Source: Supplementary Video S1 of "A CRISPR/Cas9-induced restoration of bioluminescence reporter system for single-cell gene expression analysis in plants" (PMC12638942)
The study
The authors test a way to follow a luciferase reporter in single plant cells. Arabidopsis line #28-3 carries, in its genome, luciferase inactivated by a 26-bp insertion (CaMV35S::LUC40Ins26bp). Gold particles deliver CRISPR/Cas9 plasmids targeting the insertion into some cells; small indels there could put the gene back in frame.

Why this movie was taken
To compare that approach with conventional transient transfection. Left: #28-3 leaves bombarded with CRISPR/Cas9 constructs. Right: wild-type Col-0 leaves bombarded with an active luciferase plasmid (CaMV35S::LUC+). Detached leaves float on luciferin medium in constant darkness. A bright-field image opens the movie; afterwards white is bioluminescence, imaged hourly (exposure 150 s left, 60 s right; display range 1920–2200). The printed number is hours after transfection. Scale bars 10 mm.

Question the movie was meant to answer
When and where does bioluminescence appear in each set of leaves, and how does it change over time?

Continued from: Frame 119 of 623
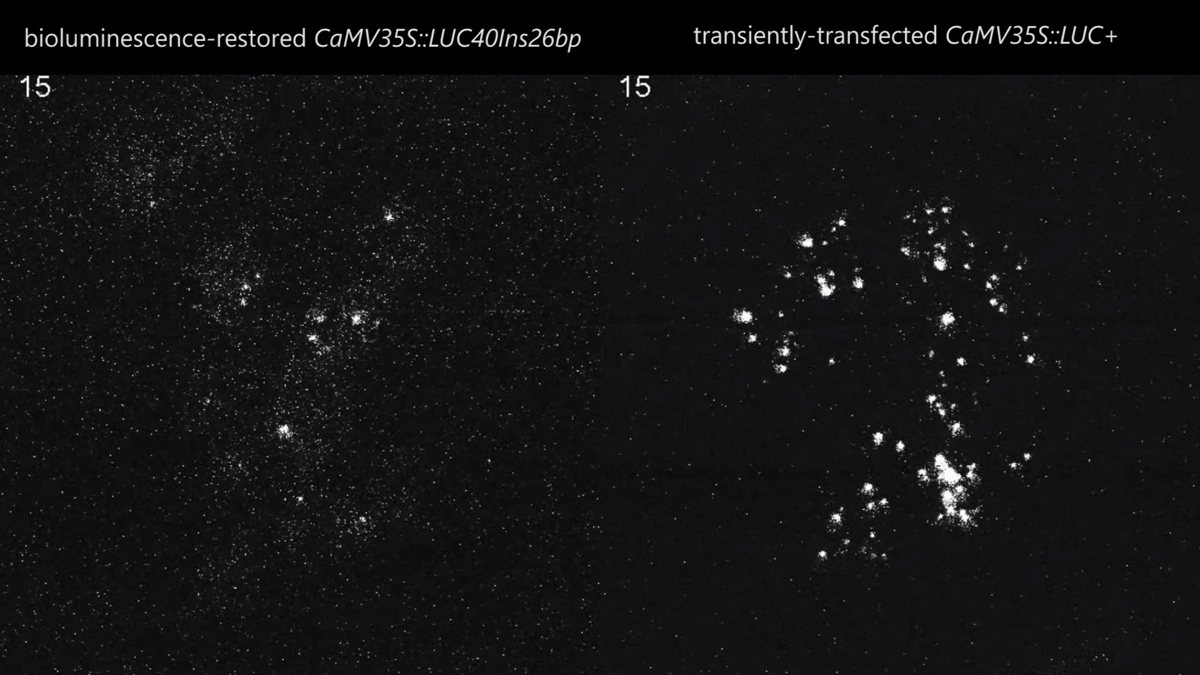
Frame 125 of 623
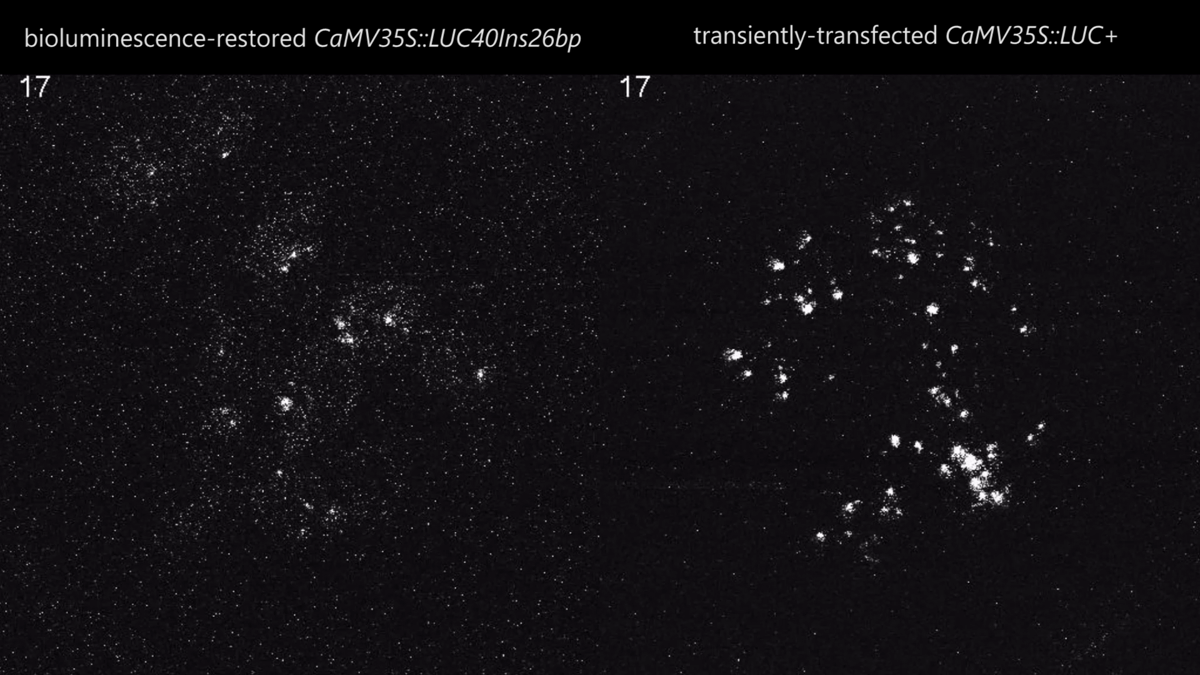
Plasmid-driven luciferase keeps running down in the wild-type cells, while the edited population grows. Once a roughly 10-degree turn of the leaves is allowed for, nearly every wild-type source can be matched, and most shrink a little each hour with none clearly strengthening. The lower cluster breaks further into separate points as glare recedes, and some faint companions in the lower-left leaf sink toward background. So gradual and widespread a drop suggests plasmid transcription is waning in many cells together, although a shared limit on luciferin or energy is not excluded.

In the #28-3 leaves, the light from points rises by about a quarter in these two hours, and clear points go from about twelve to eighteen. One leaf swings to the dish's outer side by 17 h and carries its edited cell along. That cell, the central group and the isolated cell below it stay at similar strength, so most of the rise comes from cells elsewhere reaching detection. A faint patch in a lower leaf sharpens into a close pair, and a new point appears in an upper leaf, probably cells edited later or accumulating enzyme more slowly. The new point must persist before I would count it.

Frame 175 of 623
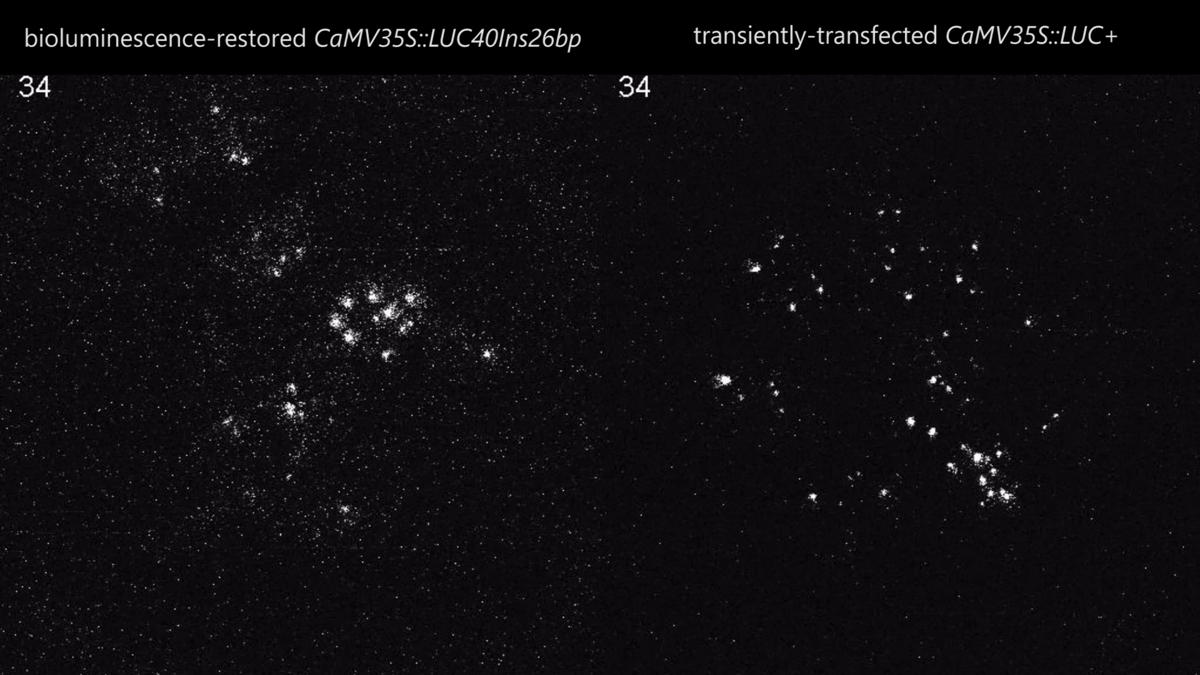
Editing brings new #28-3 cells into the reporting population for about another day-third, and the cells already on then build up enzyme, while plasmid expression in wild-type cells runs down. The central #28-3 leaf goes from about five points at 17–18 h to about ten by 21–25 h. From then to 34 h the number there hardly changes, but the light from those points roughly doubles. So recruitment in this leaf is mostly over by about a day after bombardment, and later brightening comes from accumulating luciferase. The tentative upper-leaf point persists and gains companions, as does the isolated cell below the central leaf. The points stay separate and begin at different times, which suggests independent repair events or different rates of enzyme build-up rather than spread between cells. The central leaf probably received more particles or recovered better. A few cells elsewhere, including the left-hand pair, weaken, so a restored frame does not guarantee constant output.

In the wild-type leaves, many weak sources sink into background and the lower cluster resolves into small separate points. Yet one strong source in an outer leaf stays bright while its close neighbour fades. That weakens the case for general luciferin shortage and favours waning plasmid transcription or DNA loss at cell-specific rates.

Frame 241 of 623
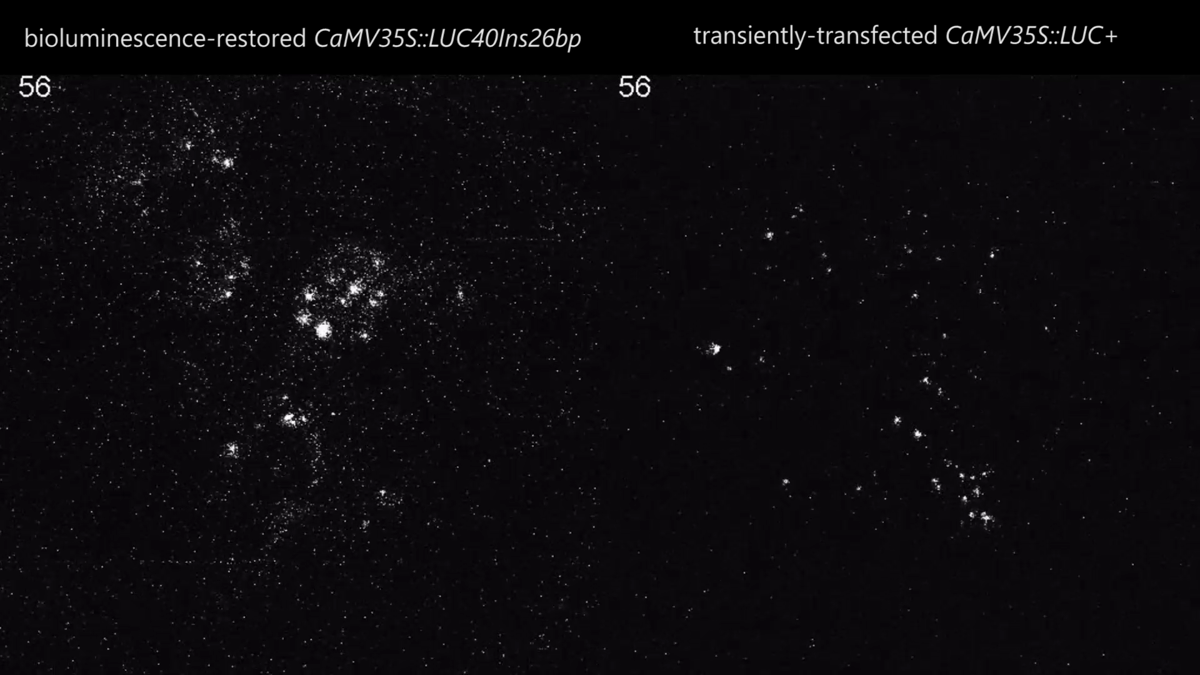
New edited cells are now appearing only rarely in the #28-3 leaves; the main change is that established ones diverge in output. The central leaf keeps roughly the same ten points from 34 to 56 h, so most detectable repair there was probably complete by 34 h. Two neighbours near its margin take opposite courses: one peaks around 41–45 h and then dims, while the other becomes the brightest in the dish by 56 h. An outlying cell beside this leaf fades. In a lower leaf, a nearly lost patch gives a clear point from 52 h that strengthens, either a late-edited cell or an earlier one recovering. With the repaired gene permanent, such differences probably reflect transcription, cell health or luciferase turnover.

In the wild-type leaves, plasmid-driven output keeps falling without clear newcomers. The lower cluster is now small separate points, and even the outer-leaf source that had stayed bright is shrinking, so its persistence was slower decline, not stable expression.

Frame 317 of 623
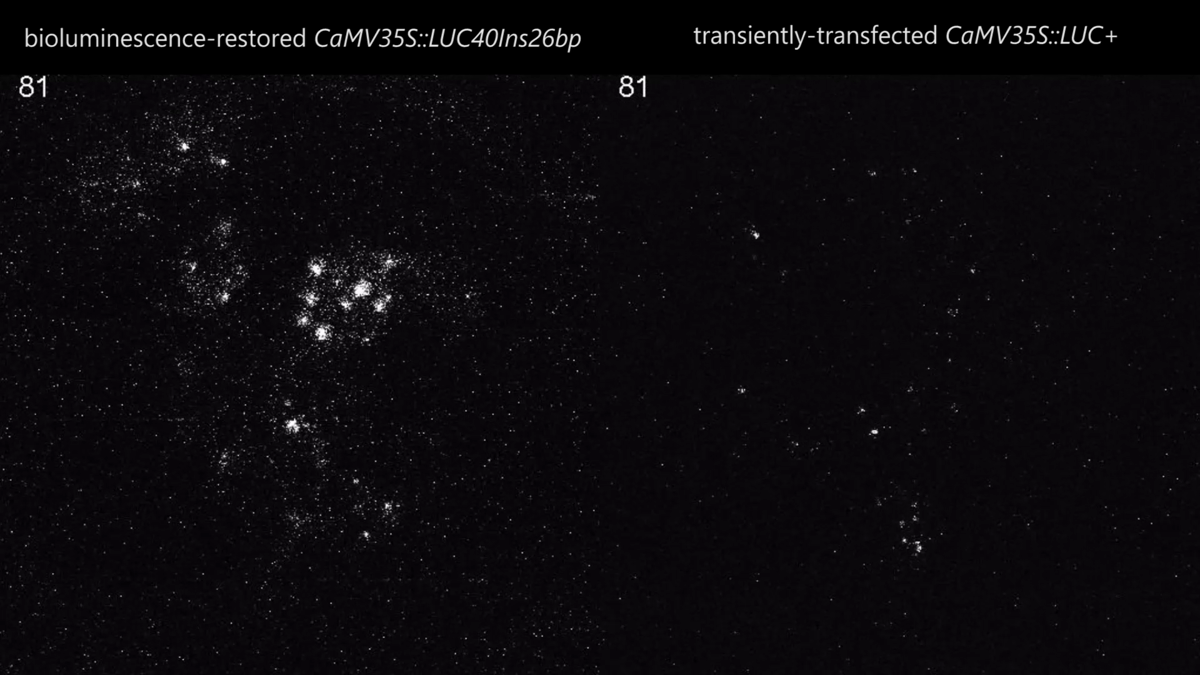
Edited #28-3 cells are still being added or reactivated, so the "probably complete by 34 h" in my earlier note on the central leaf was too firm. In that leaf, a cell near the margin is inconspicuous until about 73 h, becomes visible by 77 h and ranks among the brightest by 81 h. Late in-frame repair would explain this, but so could an earlier edit in a cell that only now raised transcription or recovered. The formerly brightest cell dims slightly, while a more central one now rivals it. Another margin cell strengthens around 73–77 h and weakens again, hinting at fluctuating expression rather than loss of the edit. Elsewhere, the left-hand source below the central leaf nearly vanishes as points in a lower leaf emerge.

In the wild-type leaves, sources matched through a further turn of about 30 degrees keep shrinking, many to background, without convincing newcomers. With its plasmid expression probably running out, even the outer-leaf source is now just a small point.

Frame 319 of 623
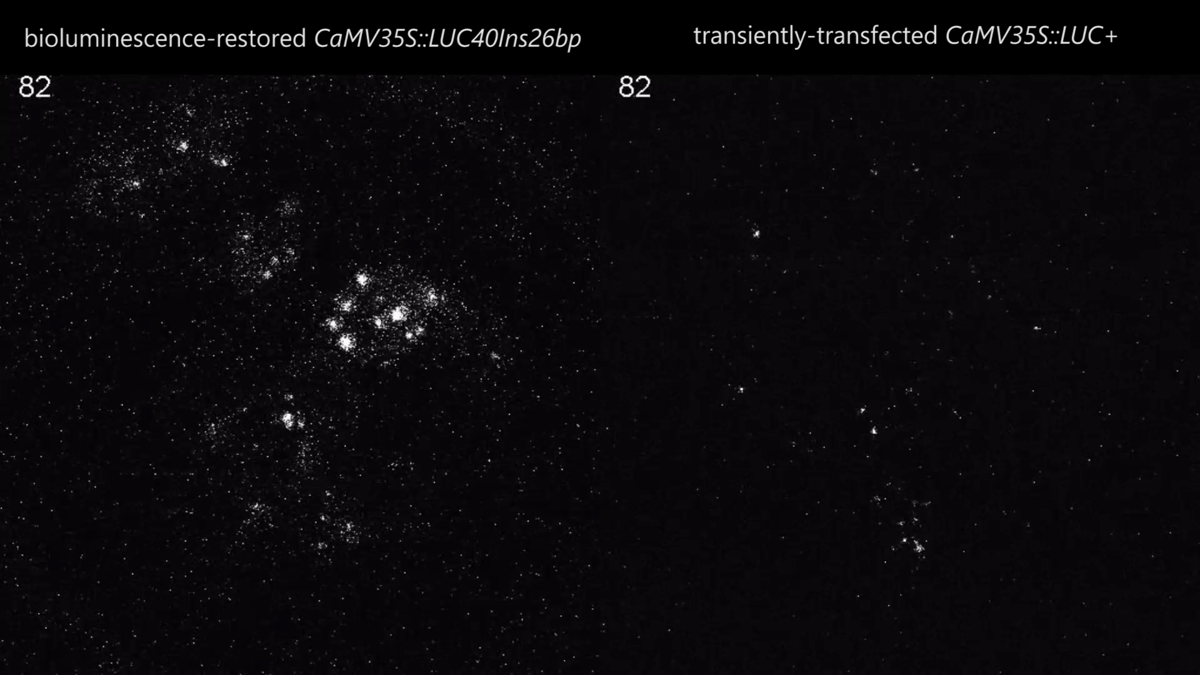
The edited #28-3 cells hold their output over this hour, and no convincing new one appears. The central leaf turns about 20 degrees clockwise, and all its bright points keep their relative positions, so the same cells are still making luciferase at 82 h. That includes the bright margin cells, whose late rise was therefore not a one-frame flash. One of a close pair near the opposite margin looks weaker, but a single hour cannot separate lower transcription or enzyme loss from photon noise. The faint outlying cell turns rigidly with the central leaf, so it probably belongs to that leaf rather than a neighbour, and it is still active.

In the lower leaf, matched points rise or fall slightly, within the range of noise. The wild-type sources stay weak, and one isolated point that looks clearer was already faintly present, so this is not evidence of renewed plasmid expression.

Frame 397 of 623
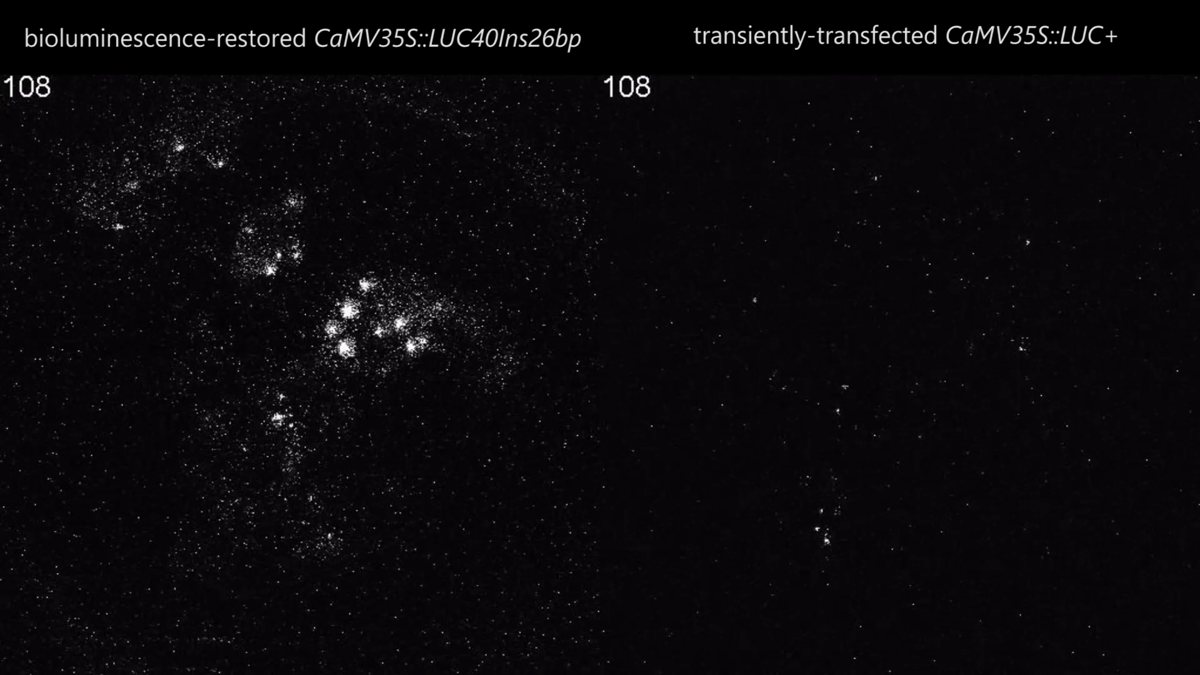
Edited #28-3 cells keep making luciferase at 108 h, each on its own course. In the central leaf, most bright points keep their relative positions. One cell in the marginal group strengthens by about 94 h and stays bright, while the more central cell that rivalled the brightest dims after about 94 h. Another near the opposite margin drops close to background by 86 h. In the small leaf above, several marginal points become clearer from 99 h, and in the outermost leaf a faint point persists from then as its older neighbours weaken. These gains could be late editing or renewed transcription in cells edited earlier.

Several #28-3 blades still glow diffusely after four days, and the glow is if anything a little stronger than at 82 h. The study's #28-3 control leaves glow in the same way without any working editing mixture, so the emission comes from the tissue or its out-of-frame gene rather than from edited cells. Continuing low leaky synthesis now fits better than a stored pool of enzyme being used up.

Wild-type sources, followed through a clockwise turn of nearly 30 degrees, shrink further. The lower cluster is down to a few specks, consistent with plasmid expression nearly ending.

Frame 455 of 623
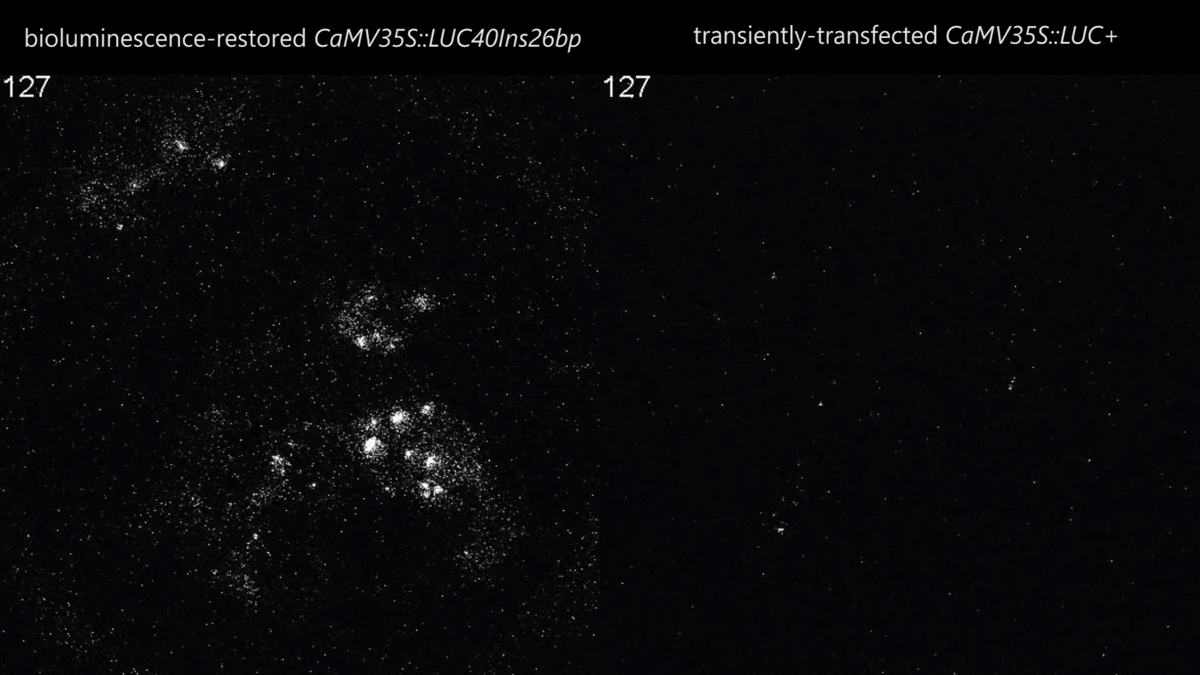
The edited #28-3 population is being maintained rather than enlarged: no convincing new cell lights up, and output keeps diverging among cells already on. The inner leaves turn together by nearly 40 degrees, and through that turn all the main central-leaf points keep their arrangement, so these cells still make luciferase at 127 h. The brightest marginal cell holds, while its close neighbour stays strong to about 114 h, then sinks after 117 h. The source in the lower leaf also ends weaker. Reduced transcription or declining cell health in leaves kept days in darkness would explain such local losses; neither requires loss of the edit. The persistent diffuse blade glow still fits low leaky luciferase.

Because separate leaves turned as one raft, my earlier use of rigid rotation to assign the faint outlying cell to the central leaf was too strong.

Wild-type sources are now barely distinguishable from noise, the lower cluster having nearly gone, so plasmid-derived luciferase is almost exhausted.

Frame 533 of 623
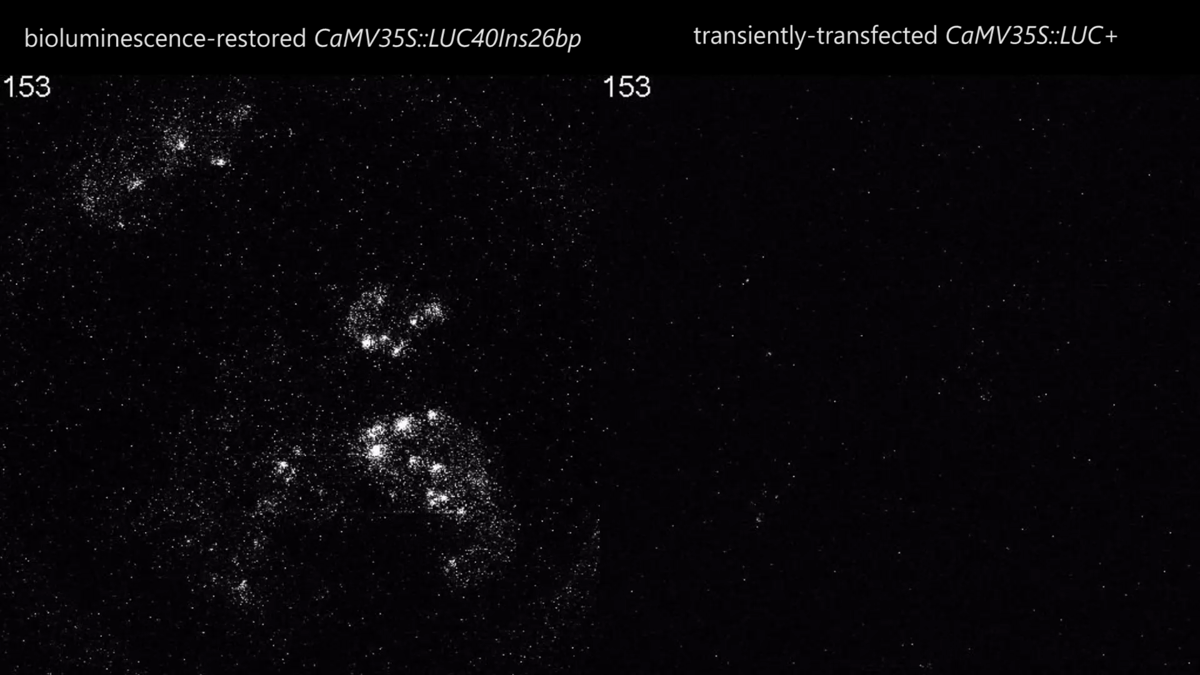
The #28-3 leaves are emitting more light after six days than they did at five, outside the central leaf, and individual cells keep moving up or down. The leaves barely turn, so points can be followed directly. The summed light of the points rises by about a quarter from 127 to 153 h, most clearly in the small leaf above the central one, where both its points and its blade glow nearly double. The central leaf's points stay level in total. There, a weak cell beside the brightest one strengthens from about 132 h and stays on. It may be the neighbour that sank after 117 h; if so, that cell had turned down expression rather than died or lost its edit. A marginal cell is clear from about 132 to 144 h and then fades, while one of the inner bright cells weakens after 144 h.

In the small leaf, a point emerges by 144 h and persists, so "maintained rather than enlarged" was premature. Late editing is possible, but I would not assume it. The study's #28-3 control leaves also brighten in some blades and petioles over these days, and the nonsense-construct dish holds a few compact points. A general rise in leaky luciferase, or renewed transcription in a previously edited cell, is at least as likely.

In the wild-type leaves, the last faint sources sink almost into noise by 153 h, as expected if plasmid transcription has essentially ceased.

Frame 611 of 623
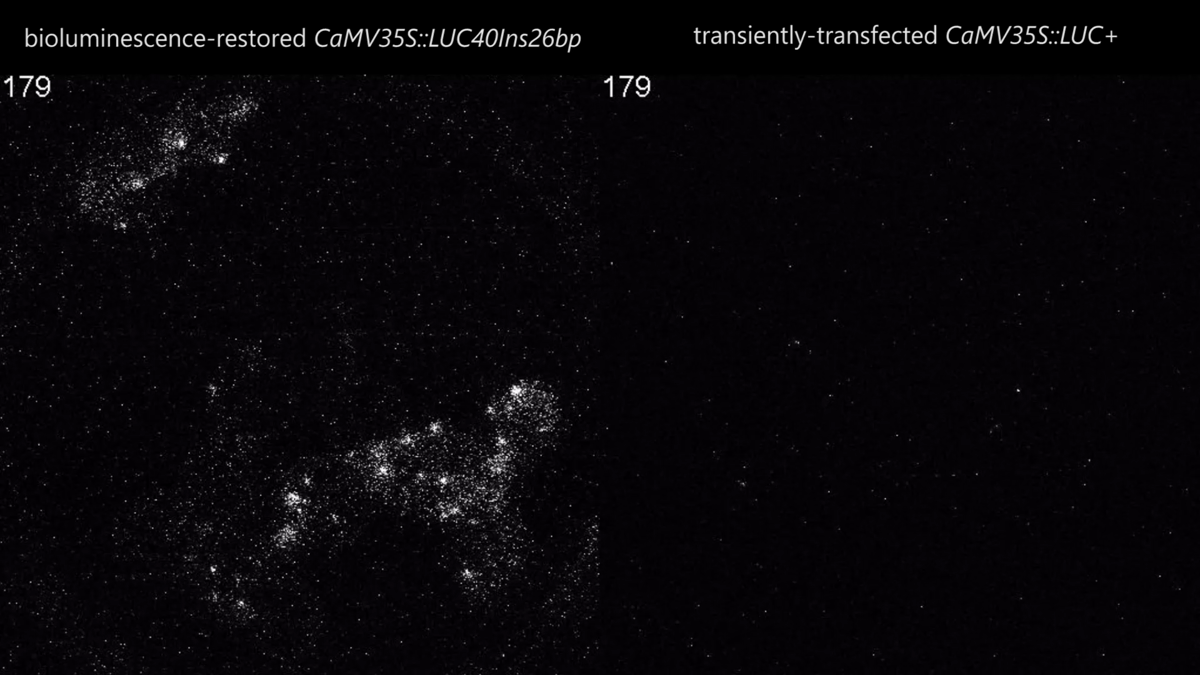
The edited #28-3 cells still make luciferase at 179 h, but the cells in the central leaf are declining together. Their arrangement is unchanged. Their summed light begins to slip from about 156 h, while the bright marginal group holds to about 166 h and then dims from about 170 h; by 179 h the leaf's points give about half the light they gave at 153 h. The same blade's diffuse glow falls much less until the last few hours. If that glow is leaky luciferase using the same ATP and luciferin, a shortage of either would have dimmed both. Falling transcription or health of the edited cells, perhaps as the leaf senesces after a week in darkness, therefore fits better than an energy shortage, and loss of the edit is not required. Dish-wide luciferin shortage also fits poorly, because points and a patch in the left-hand leaf strengthen and the outermost leaf's cells hold.

Within a single hour, between 164 and 165 h, the small upper leaf drifts against the central one, turning roughly a quarter-turn clockwise. Its bright marginal cell moves with it and by 179 h is among the strongest in the dish, so the new points beside the central leaf are not new edits.

The wild-type leaves show only specks near noise, with no recovery of plasmid expression.

